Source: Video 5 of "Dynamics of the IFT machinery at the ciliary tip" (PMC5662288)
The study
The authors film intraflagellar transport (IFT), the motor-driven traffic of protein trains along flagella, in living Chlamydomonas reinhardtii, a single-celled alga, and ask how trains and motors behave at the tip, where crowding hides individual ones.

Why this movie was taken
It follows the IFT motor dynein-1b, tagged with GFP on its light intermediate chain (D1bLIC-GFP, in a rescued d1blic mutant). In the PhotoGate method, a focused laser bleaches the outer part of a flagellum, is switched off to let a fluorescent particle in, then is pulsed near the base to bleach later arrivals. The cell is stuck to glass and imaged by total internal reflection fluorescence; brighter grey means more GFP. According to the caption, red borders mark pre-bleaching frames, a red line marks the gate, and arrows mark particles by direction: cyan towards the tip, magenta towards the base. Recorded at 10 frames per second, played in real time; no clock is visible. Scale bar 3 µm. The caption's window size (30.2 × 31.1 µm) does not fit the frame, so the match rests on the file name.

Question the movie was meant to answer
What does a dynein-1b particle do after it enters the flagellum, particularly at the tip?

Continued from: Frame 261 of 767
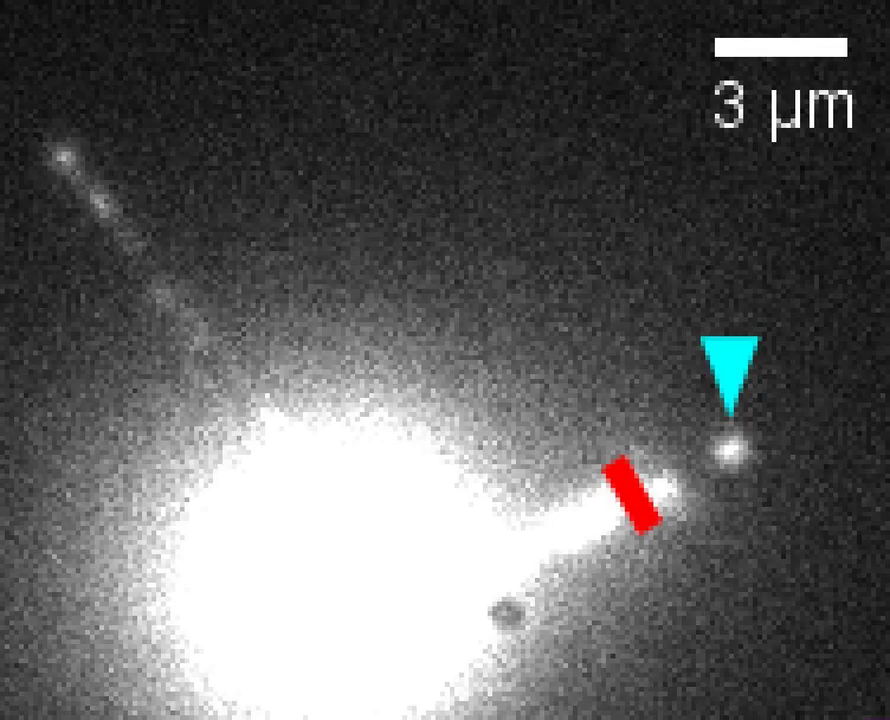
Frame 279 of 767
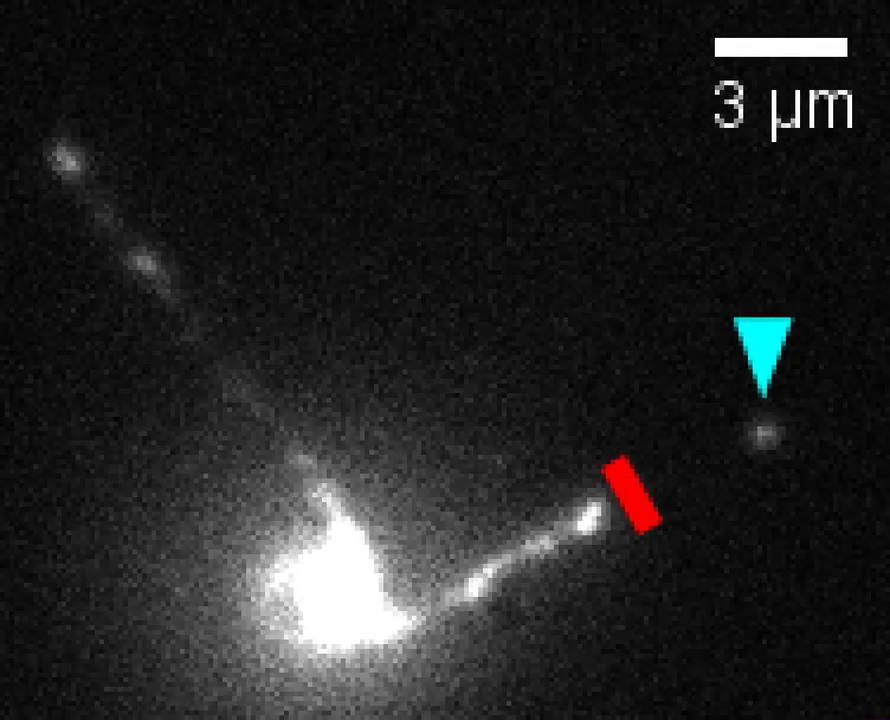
Kinesin-2 is probably still carrying the isolated dynein-1b particle to the tip of the brighter flagellum. The marked particle advances about 0.8 µm in 0.6 s, a steady 1.4 µm/s or so and nearly unchanged from before the gate. It brightens with the gate pulse, then dims as the haze collapses, so the pulse lit it without bleaching it completely.

Isolation has improved: the D1bLIC-GFP signal just beyond the gate fades with the pulse and does not return, fitting bleaching of the trailing dynein or the end of scattered laser light. Patches on the cell-body side move out 0.3-0.5 µm once the haze clears, but none has crossed the gate.

In the dimmer flagellum, dynein-1b is again active as the motor. A second returning punctum, beginning about 1.3 µm short of the tip, moves steadily baseward by 1.7 µm (roughly 2.9 µm/s), near normal retrograde speed. It appears where an outbound train had just been, so the two may have crossed there, or that train may have turned back before the tip; its turnaround was not resolved.

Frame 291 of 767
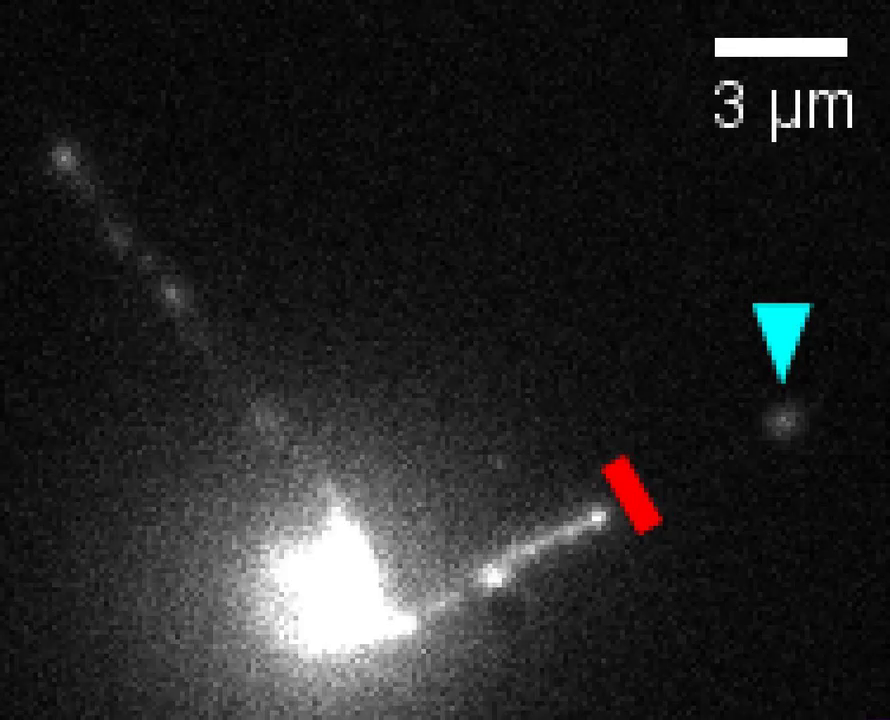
Kinesin-2 probably still carries the isolated dynein-1b particle outward in the gated flagellum. The particle gains another 0.5 µm or so in 0.4 s, about 1.4 µm/s, with no arrest or reversal. It is now about 9.5 µm from the visible edge of the cell body, close to the earlier flagellar length estimate, so the tip is probably near.

A second gate pulse brightens the particle, which dims again as the haze collapses. The D1bLIC-GFP spot on the cell-body side of the gate shrinks and fades, probably through bleaching, while a patch behind it advances about 0.4 µm. No newcomer appears beyond the gate.

In the dimmer flagellum, dynein-1b probably continues hauling the same punctum baseward, another 0.9 µm at about 2.3 µm/s. This sustained run strengthens its identification as retrograde transport. Fainter puncta now lie between it and the dimming tip, perhaps later departures. Haze hides how a punctum near the base arrived, so its direction remains uncertain.

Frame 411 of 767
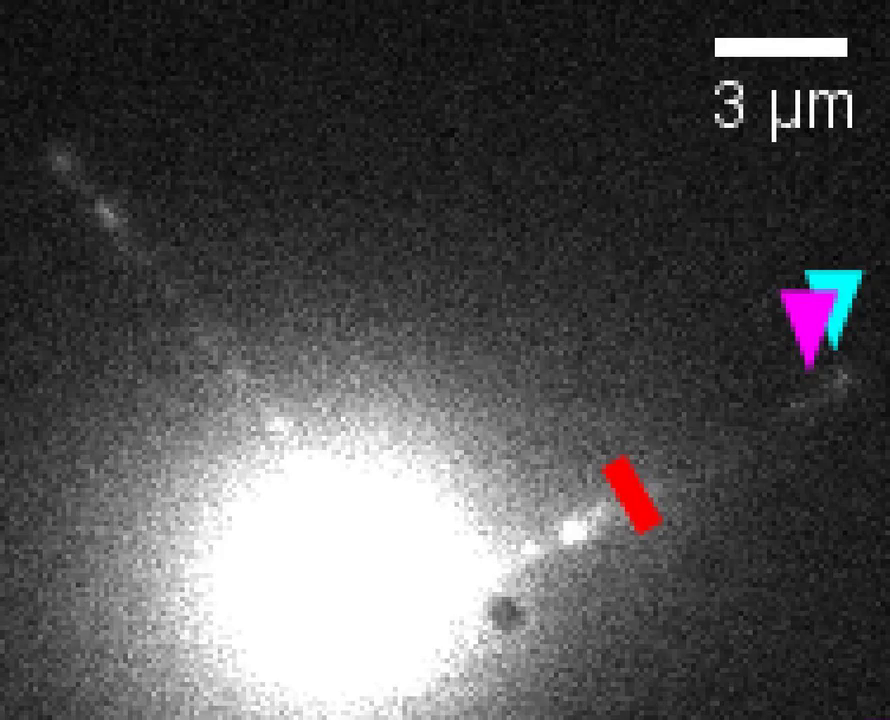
Dynein-1b now leaves the tip of the gated flagellum in portions. Kinesin-2 carries the isolated D1bLIC-GFP particle another 1.6 µm or so, to the tip, about 1 s into the interval. The particle rests there about 2.3 s. A fainter punctum then separates and moves baseward to about 1.1 µm away, pausing partway, while one spot stays. The particle therefore probably held several dyneins. Splitting would fit trains being remodelled at the tip, with some motors activated before others. The waiting spot had already dimmed after gate pulses, so bleaching also removes part of its signal. A bleached-through newcomer is less likely, because the departing spot emerges beside the waiting one.

On the cell-body side, successive dynein puncta move up to the gate at about 0.9 µm/s and none appears beyond it, as expected of bleaching there; the latest slows just short of it. In the dimmer flagellum, one punctum returns along most of the shaft at about 2.3 µm/s, and a large one then leaves the tip more slowly (about 1.6 µm/s), leaving less dynein there. The haze swelling again reflects another gate pulse.

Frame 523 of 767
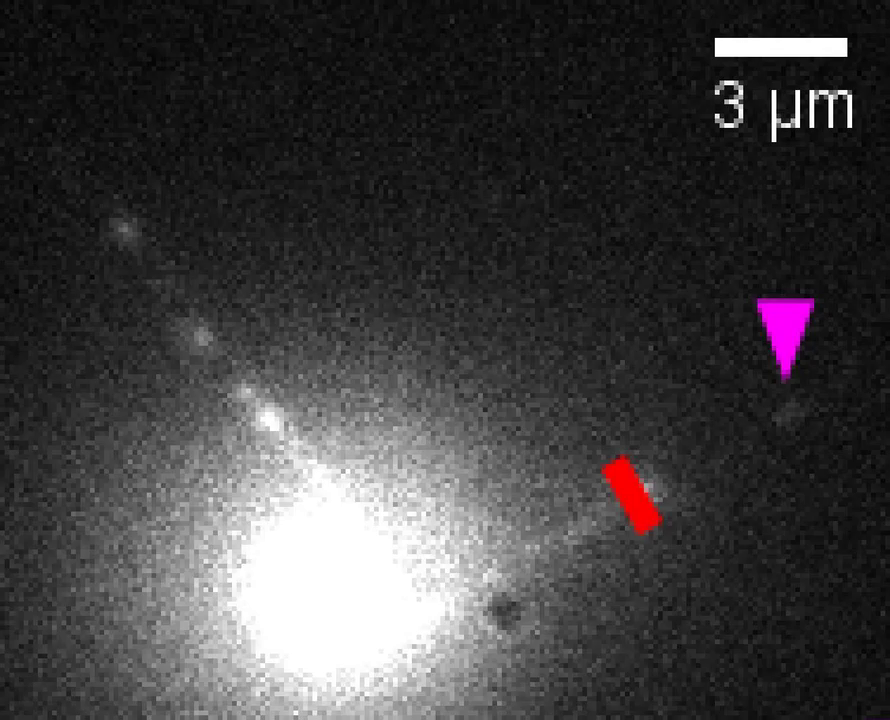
Dynein-1b makes its return from the tip of the gated flagellum in turn. The first portion, faint and spread out, seems to be joined by a second weak punctum from the tip side; together they form a clearer D1bLIC-GFP spot that runs baseward at about 1.5 µm/s, slows, and vanishes beside the gate, where a pulse would bleach it. The portion that stayed behind leaves the tip about 3.2 s after the first, having waited about 5.5 s since arrival. It moves baseward at about 1 µm/s and ends about 1.4 µm from the tip, which is then dark.

The signal just beyond the gate returns with each pulse and disappears between them, so it probably includes laser-excited light, not only the trailing dynein I proposed at frame 261. On the cell-body side, the bright slow punctum creeps up to the gate at about 0.6 µm/s and is lost there, probably bleached.

Between pulses, the haze collapses to a bright focus where both flagella meet, fitting a dynein pool at the bases. In the other flagellum, the large returning punctum runs to within about 3 µm of the base at 1.6 µm/s, while new outbound trains move at only about 1 µm/s: traffic is slowing.

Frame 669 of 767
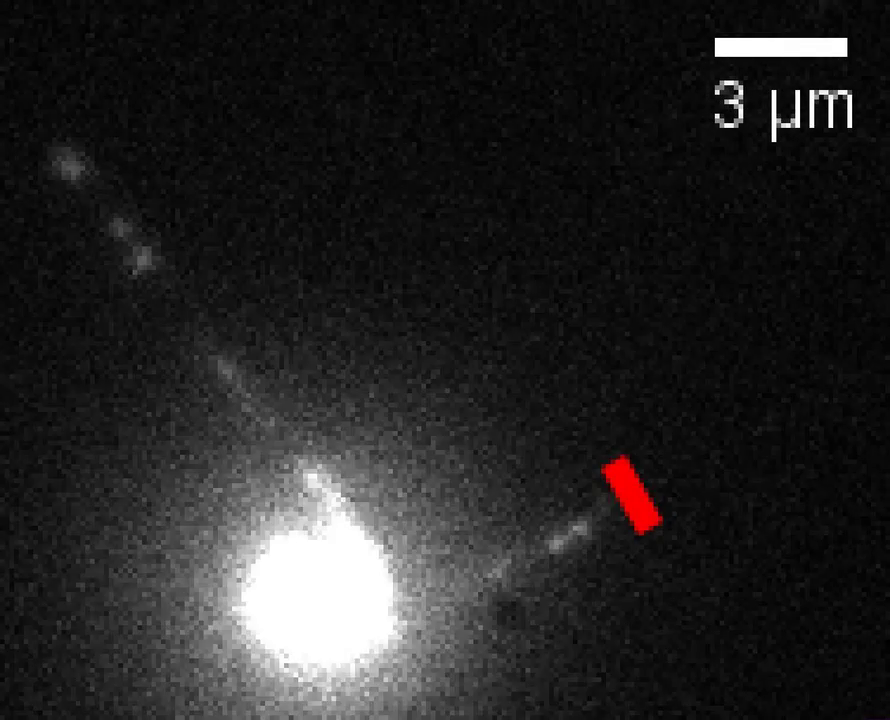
Dynein-1b carries the last portion of the isolated particle most of the way back. In the gated flagellum, the faint D1bLIC-GFP punctum pauses briefly about 2 µm from the tip. It then moves baseward at about 1 µm/s, brightens in a gate pulse just beyond the gate, and is gone. The authors' marker follows it up to the gate, and nothing fluorescent is left between gate and tip. Whether it passes on to the base cannot be seen, because the gate would bleach it.

On the cell-body side, a close pair of dynein puncta emerges from the proximal signal and advances toward the gate at about 0.6 µm/s, probably carried by kinesin-2. Nothing fluorescent persists beyond the gate after later pulses; the glow there again vanishes with the pulse, supporting laser-excited light.

In the other flagellum, one train reaches the tip at about 1 µm/s, and two more follow at about 0.9 µm/s. A fainter punctum nearer the base returns at about 0.9 µm/s, against 3.5 µm/s earlier in this movie. Traffic has slowed in both directions and both flagella; accumulated light damage is a possible cause, but this movie cannot identify it.

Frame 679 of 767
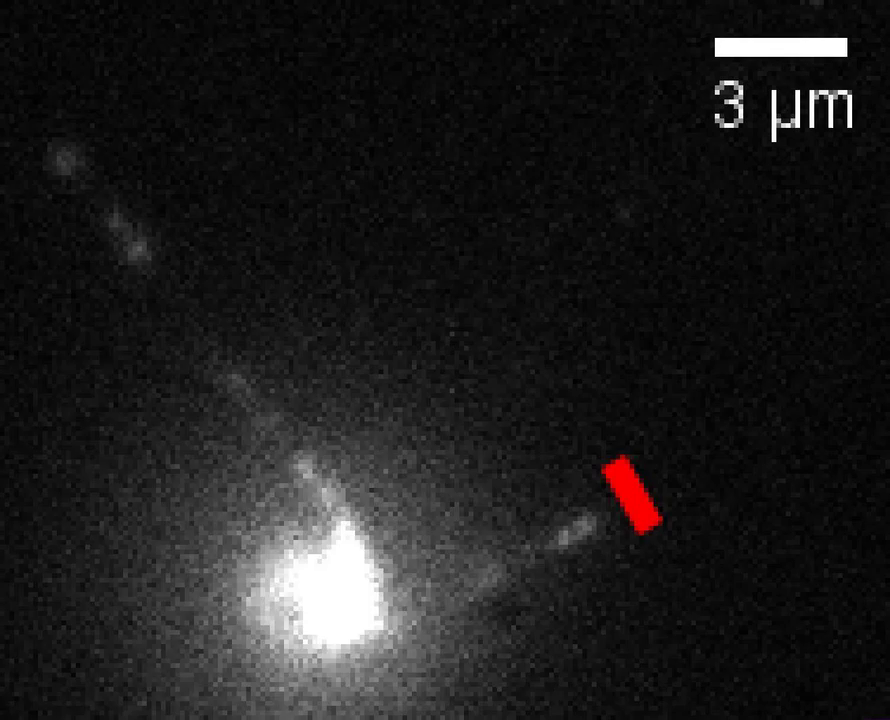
Kinesin-2 is probably still moving dynein-1b outward, slowly, in both flagella. On the cell-body side of the gate, the close pair of D1bLIC-GFP puncta creeps about 0.25 µm toward the gate in 0.3 s (roughly 0.8 µm/s), as do the two distal puncta in the other flagellum. This fits the slowed traffic I described last time, although a slight shift of the cell could account for part of such small movements.

Closer to the base of that flagellum, opposing traffic is clearer: a faint punctum moves about 0.3-0.4 µm baseward, probably hauled by active dynein, while another moves outward by a similar distance. One common shift cannot explain both.

A gate pulse comes and goes without bleaching out the pair, still about 1 µm short of the gate, and no fluorescent particle is left beyond it. Afterwards the cell-body signal concentrates where the flagella emerge. This again fits a dynein pool at the bases.

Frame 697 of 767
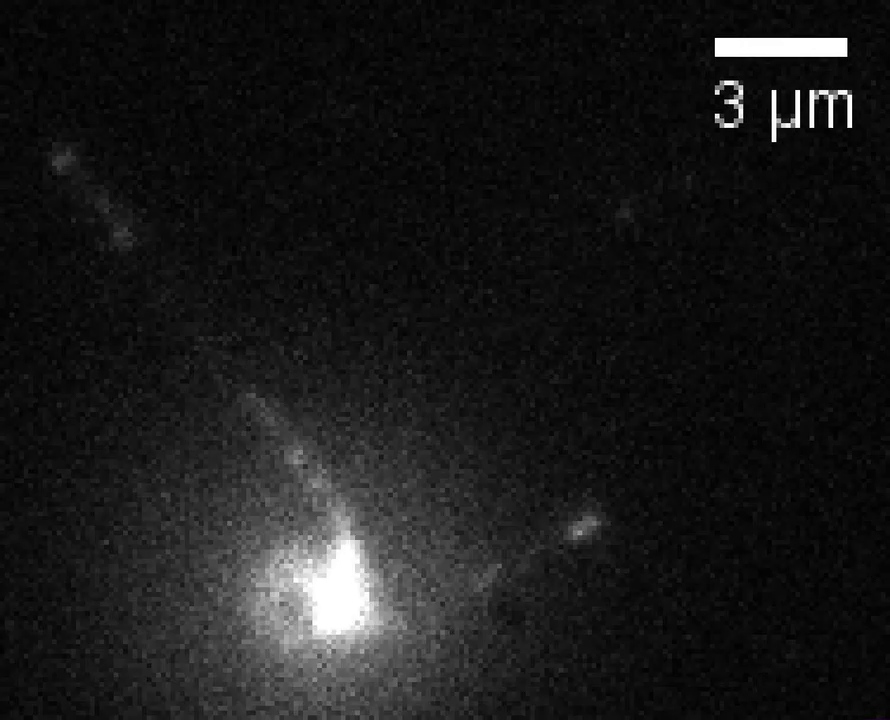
Kinesin-2 is probably still carrying dynein-1b slowly toward the gate. In the gated flagellum, the trailing D1bLIC-GFP punctum of the close pair gains about 0.3 µm on the cell-body side of the gate while the leading one barely moves, so the two compact into one spot. The leading train may have paused while the other caught up. The spot survives another, weaker gate pulse, after which the gate line disappears; with gating apparently stopped, it could cross unbleached, but it has not yet. A fainter punctum nearer the base stays put.

In the other flagellum, the outermost punctum now holds still, probably at the tip, while the next one closes on it by about 0.5 µm in 0.6 s (roughly 0.9 µm/s). Closer to the base, the faint returning punctum moves another 0.5 µm baseward, toward one advancing about 0.3 µm. These differing motions exclude cell drift as the sole cause and strengthen the case for slow traffic in both directions.

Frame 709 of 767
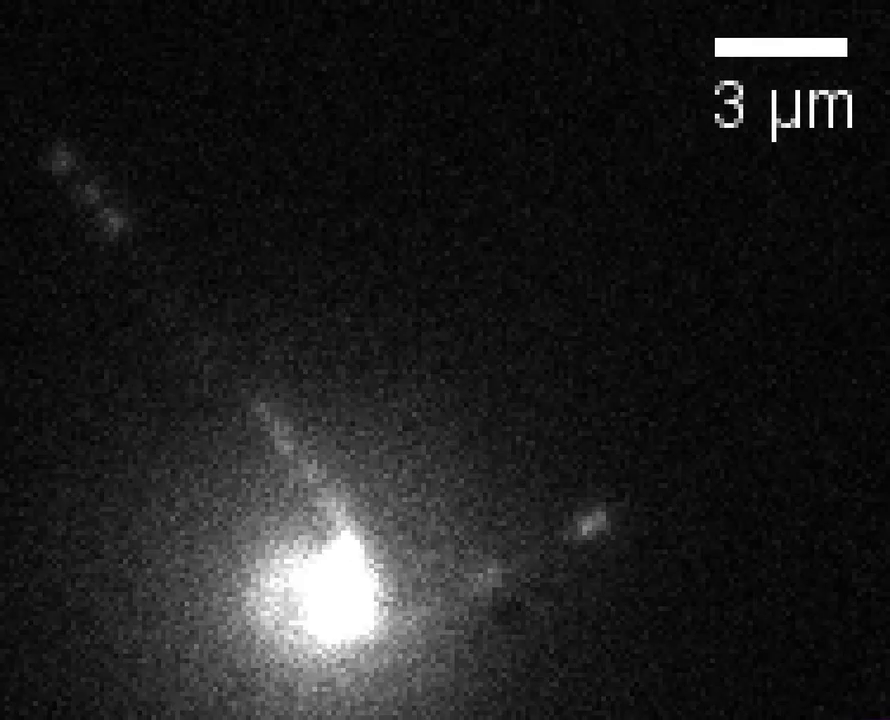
Kinesin-2 is probably still carrying dynein-1b slowly outward in both flagella. In the flagellum that was gated, the compact D1bLIC-GFP spot advances about 0.2 µm in 0.4 s (roughly 0.5 µm/s) and stays bright, with no particle visible beyond it, while the fainter punctum nearer the base barely moves.

In the other flagellum, the outermost punctum again holds still, supporting its placement at the tip. The next punctum closes on it by about 0.3 µm, and another behind advances similarly, so trains are probably bunching behind the tip.

Closer to the base, opposing traffic continues: the faint returning punctum moves about 0.3 µm baseward as the outbound one advances about 0.4 µm (roughly 0.9 µm/s), narrowing their gap. Another punctum follows outward, then blurs.

The cell-body haze swells and partly recedes, but the rest of the field does not brighten as it did in every full gate pulse. This is probably only flicker of the cell-body signal, and gating does appear to have stopped.

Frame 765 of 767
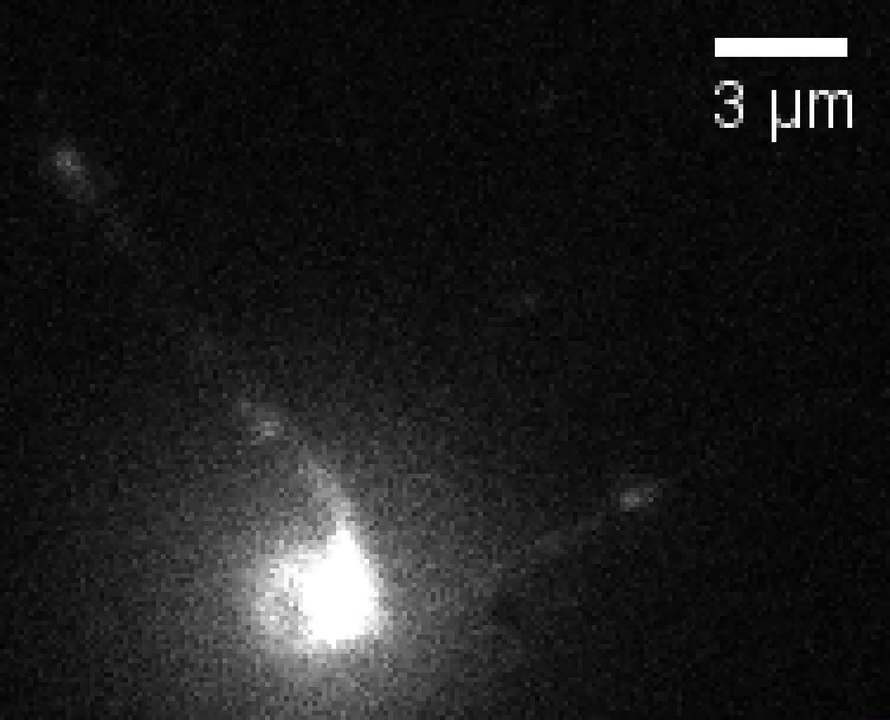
Kinesin-2 has probably now carried the compact dynein-1b spot up to where the gate lay. The D1bLIC-GFP spot gains about 1.1 µm outward in 1.9 s, roughly 0.6 µm/s, far below the 2 µm/s or more of the trains early in this movie, and dims slightly but is not bleached out. No laser pulse brightens the field in this interval, as expected once gating has stopped. Nothing fluorescent lies ahead of the spot, and the movie is too near its end to show its turnaround.

In the other flagellum, the dynein queued behind the tip closes up, leaving one tip spot with a short tail. This fits trains arriving and unloading. The tip does not brighten, so departure of dim motors or bleaching probably offsets these deliveries.

Nearer that flagellum's base, the outbound train first gains about 0.8 µm at roughly 0.65 µm/s. Late in the interval its punctum drifts about 0.25 µm baseward, perhaps taken over by active dynein or carried by a small shift of the flagellum, while the faint returning punctum is lost as the two meet. Whether they passed each other cannot be established.

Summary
Kinesin-2 carries dynein-1b to the flagellar tip as cargo of IFT trains, and dynein then powers the return. Each image is repeated over three file frames, so the movie lasts about 26 s. At first (0-2 s) D1bLIC-GFP crowds the brighter flagellum, and single turnarounds are hidden. Laser bleaching from about 2 to 5 s darkens its outer half in two sweeps; between them, two trains still move outward. One particle then splits from the unbleached stretch at about 6.2 s and moves outward at 1.4-1.5 µm/s, while gate pulses from 8.7 to 23 s bleach later arrivals. It reaches the tip at about 10.7 s. A first portion departs at about 13 s and reaches the gate at about 17 s; the rest leaves at about 16.2 s and reaches the gate by about 21 s, after which nothing fluorescent remains beyond it. In the other flagellum, outbound speed falls from about 2.5 to 0.9 µm/s and return speed from about 3.5 to 0.9 µm/s. No laser pulse follows the gate's disappearance, and a new spot then creeps to the gate site.

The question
The movie answers this partly. The isolated dynein-1b particle travels to the tip, waits, and returns in at least two portions. Frames 186-291 show its approach, frames 390-411 show one spot moving baseward while another stays, and both portions can be followed back to the gate, the second by about frame 633. Tip dwell is about 2.3 s for the first portion and 5.5 s for the second, from the particle's track and the authors' markers. Dwell includes no view of dynein's activation or train disassembly. Gate pulses also dim the waiting spot, so brightness does not count motors. Passage from gate to base was not seen, since the gate would bleach the motors, and one particle cannot establish typical behaviour.

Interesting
1. One arriving particle leaves in portions about 3 s apart, and a second weak punctum seems to catch up with the first portion. Dyneins from one train may activate or join return trains independently. Confidence is moderate, because a bleached-through newcomer is possible and bleaching alters brightness. Counting GFP bleaching steps before and after splitting, across many particles, would test this.

2. Dynein traffic starts at normal speed, near the 2.1 µm/s outbound and 3.6 µm/s returning of other work (PMC7652414), then slows about threefold or more in both directions. Both flagella end up slow, including the ungated one. Light damage or falling energy supply could contribute. The slowing is clear, but its cause is unknown. Comparing laser doses, with an unpulsed cell filmed for the same time, would separate these explanations.

3. Only the brighter flagellum begins with a large tip pool, although both belong to one cell. Dynein unloading and departure may be regulated separately in each flagellum. Confidence is low, since distance from the glass or earlier bleaching could explain it. A second tag on an axonemal protein, with both flagella equally close to the glass, would provide a reference.

